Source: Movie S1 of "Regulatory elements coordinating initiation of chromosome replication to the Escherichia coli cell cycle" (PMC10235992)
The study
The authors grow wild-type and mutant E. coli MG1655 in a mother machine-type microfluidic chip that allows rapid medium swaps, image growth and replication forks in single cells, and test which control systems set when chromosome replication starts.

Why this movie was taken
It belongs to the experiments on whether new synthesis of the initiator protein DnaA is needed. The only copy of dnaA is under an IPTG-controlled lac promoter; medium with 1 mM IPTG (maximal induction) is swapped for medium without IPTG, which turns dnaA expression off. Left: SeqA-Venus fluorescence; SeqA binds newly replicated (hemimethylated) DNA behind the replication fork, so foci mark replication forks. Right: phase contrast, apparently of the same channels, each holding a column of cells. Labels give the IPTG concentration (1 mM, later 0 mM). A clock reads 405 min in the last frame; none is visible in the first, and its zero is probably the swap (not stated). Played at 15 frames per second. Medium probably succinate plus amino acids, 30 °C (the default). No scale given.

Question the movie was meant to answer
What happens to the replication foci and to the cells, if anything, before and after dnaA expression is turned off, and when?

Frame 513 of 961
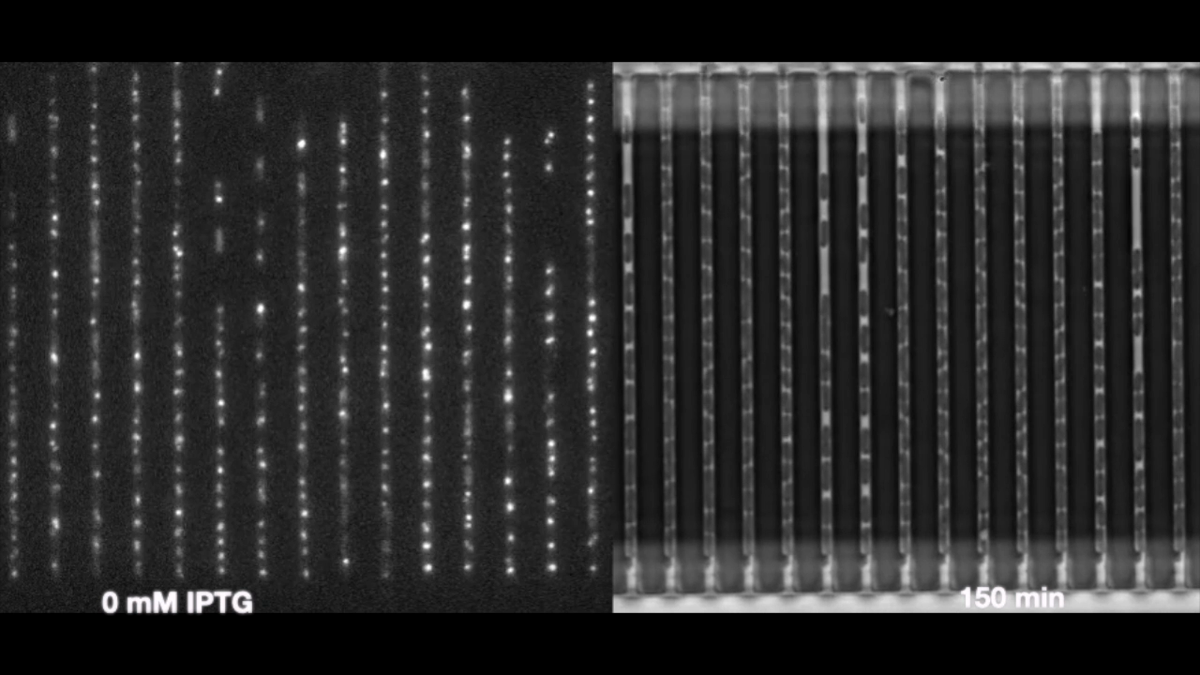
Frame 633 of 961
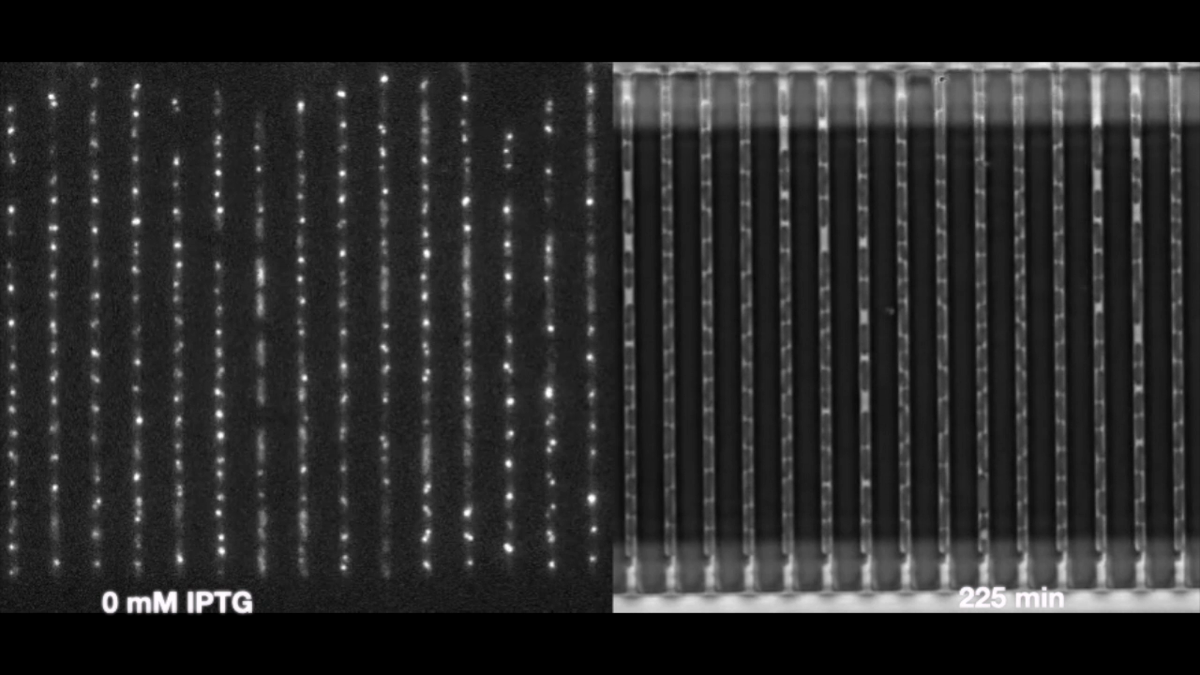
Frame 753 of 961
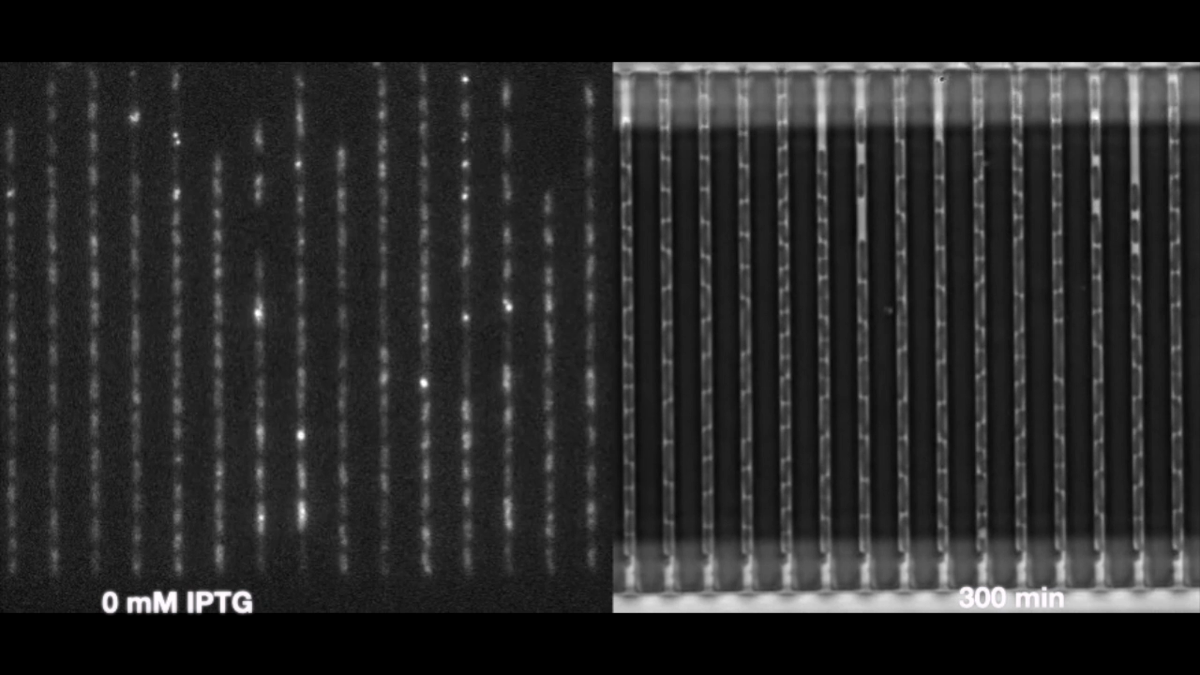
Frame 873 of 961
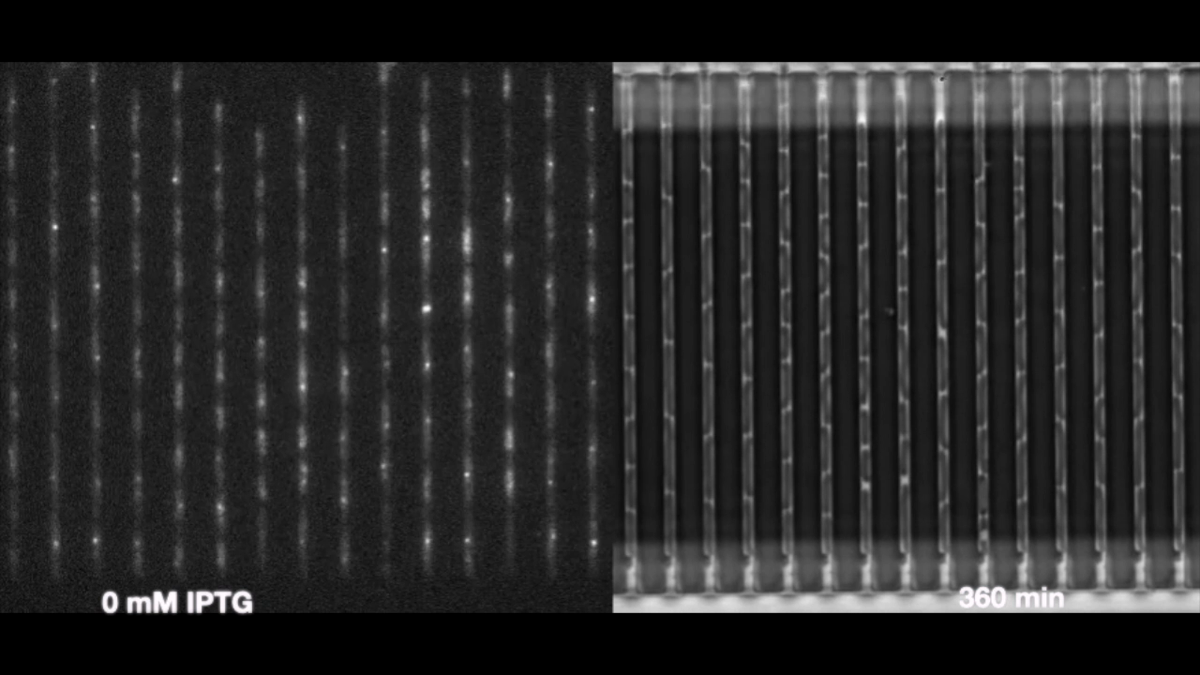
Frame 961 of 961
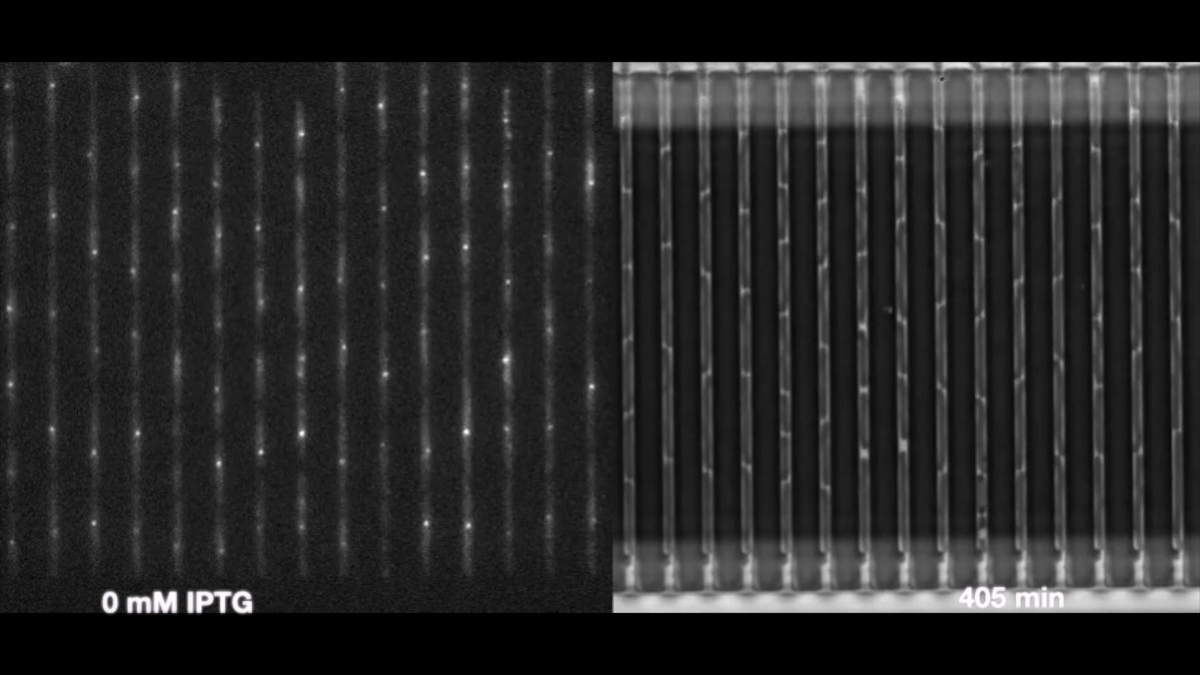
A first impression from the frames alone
Replication foci return, sparse and single, after a deep lapse without inducer. Seen: by about 300-330 min nearly all cells hold only diffuse SeqA-Venus patches. Small sharp foci then appear cell by cell and are widespread by 405 min, with some lasting tens of minutes. Known: without synthesis, DnaA concentration only falls with growth, so growing larger does not by itself raise DnaA per origin. Inference, three routes: (a) leaky lac expression adds DnaA with volume until large cells reach threshold; (b) once forks vanish, fork-linked inactivation of DnaA-ATP (RIDA) stops, so remnant DnaA shifts to the ATP form and fires again, a self-correcting feedback; (c) firing that does not depend on DnaA. Leak predicts a fixed, larger volume per origin at restart. RIDA release predicts a fixed delay after the last fork disappears.

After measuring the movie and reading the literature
DNA-copying foci return late in giant cells
Hours after E. coli stop making the protein that starts DNA copying, sharp replication foci vanish from all 53 deep cells that could be followed, yet about an hour and a half later 28 of 56 of these much enlarged cells carry a sharp focus again, usually one near mid-cell; in one cell it clearly ended with a divided nucleoid.

What cannot be tested comes first. This movie has no replisome or origin marker, DNA content, DnaA measurement or mutant. The return of foci is seen; that they are forks is inferred, and their cause is unknown.

When the only dnaA gene is switched off, cells keep starting replication for about four hours, as the paper plots, and then largely stop. The movie continues for about three more hours. Sharp SeqA-Venus foci fall from about 300 in the field to 7 near 329 min. Among deep cells followed between their septa, 0 of 40 had a sharp focus at 294 min and 0 of 53 at 317 min. They then return cell by cell: 10 of 57 at 363 min, 28 of 56 at 418 min (16 to 33 of 56 depending on threshold). A low threshold hides the return because fading haze dominates, but the focus signal rises in absolute terms in single cells. New foci have normal width and 98% start in the middle half of the cell, at a length of about 60 px, against 27-29 px septum spacing before the swap.

Are they forks? Probably, at about 70%. One channel 4 focus lasted about 50 min, near the C period implied by the supplement, and its nucleoid then split into two lobes, one with a new peak. I checked how specific that is: two lobes occur in 1 of 4 cells whose focus ended, 0 of 37 with a focus still present and 0 of 16 in the no-onset group. So the sign is specific, but completion rests on one cell. Against it, 20 of 23 early-onset foci last to the end, some beyond a normal C period, without nucleoid division. Slowed forks would explain this, since growth slows, but so would stalled forks or aggregates.

The proposed routes are not separated. Onset length varies by 24%, time since birth by 30%, and the two are correlated at 0.83. The gap from old to new focus is 109±34 min in 19 cells, which does not support a fixed timer. Of 5 clean negatives, 4 were already longer than the median onset length, which is weak evidence against a sharp size threshold. Residual mRNA of 0.1-0.3% (Fig. S3A) keeps leak possible; RIDA release stays possible too.

The source reports arrest and filaments, plots to 240 min (Fig. 6 and S3), and does not mention a return in the passages read. Incomplete arrest is known: CRISPRi at oriC is not fully penetrant, and extra initiations under limiting DnaA have been suggested. What is left as new is the counted lapse and return, in one field of one movie.

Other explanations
1. LEAK TO A SIZE THRESHOLD (30%). For: residual mRNA; onset length slightly less variable than time since birth (CV 0.24 vs 0.30). Against: 4 of 5 cells that never exceeded LoG 30 (among cells without an onset, channel 1's dim one left out) were longer at the end than the median onset length. The earlier-looking '12 of 14' is unreliable because the detector misses dim foci. Volume per origin was not measured.
2. RIDA RELEASE, remnant DnaA turning to the ATP form, with or without DARS (25%). For: forks are absent beforehand; the authors argue that RIDA stops at termination. Against: last old focus to new focus is not fixed (109±34 min, CV 0.31, n=19), though off-times rest on extrapolated boundaries. Size and time are confounded (r=0.83; 0.78), so neither prediction is cleanly tested.
3. BOTH TOGETHER (15-20%). Fits the spread; not separable here.
4. SeqA AGGREGATES, or SeqA on stalled or repair forks (20-25%). For: 20 of 23 foci persist to the end without visible duplication; channel signal per length halves (45 to 21), so the reporter is not controlled. Against: single and central, absent in 0/53 cells beforehand, and one focus ended with nucleoid division.
5. DnaA-INDEPENDENT firing (about 5%). No RNase H defect described; the pixels do not speak to it.
6. CONTRAST ARTEFACT (3%). Against: absolute LoG rises in single cells from about 15-20 to 40-80.
7. OLD FORKS PERSISTING: excluded for the cells followed through the lapse.

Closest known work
NEAREST: PMC10235992 (source; passages and figures opened): same movie; initiation continues at rising size after turn-off, then arrest and filaments. What is left as new: the fork-free lapse followed by cell-by-cell return after about 320 min, with counts.
PMC7818497 (Riber & Løbner-Olesen 2020, passages opened): stopping DnaA synthesis arrests initiation; transcription near the origin may allow a few extra initiations as DnaA becomes limiting. Differs: bulk cytometry, short times, no late return without DnaA synthesis.
PMC11666246 (genome dilution, eLife 2024, passages opened): growth slows in enlarging cells blocked for replication; CRISPRi oriC arrest 'not fully penetrant'. Same kind of incomplete arrest; no timed restart in the passages read.
PMC13674477 and PMC11732032: opened by keyword only, nothing matching seen.
PMC4204900 and PMC12000880: abstracts only; SeqA focus dynamics, and oriK origins in RNase H mutants.

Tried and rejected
Low-threshold counting (LoG>15-20) shows only a fall, from haze granules. Masking by haze rejected from absolute per-cell LoG. Persistence of old forks rejected from kymographs. Size-versus-delay test inconclusive: confounded, censored. Using undetected cells against a size threshold (12 of 14) withdrawn in that form, because dim foci are missed. Nucleoid division as a general sign of completed replication: tested in 57 cells, found in 1. Automatic durations gave short flickering runs of 11-18 min and two false early onsets. The channel 1 run of about 50 min was dropped because its line partly continues. One montage panel failed and one edge channel wrapped. Other movies: none.

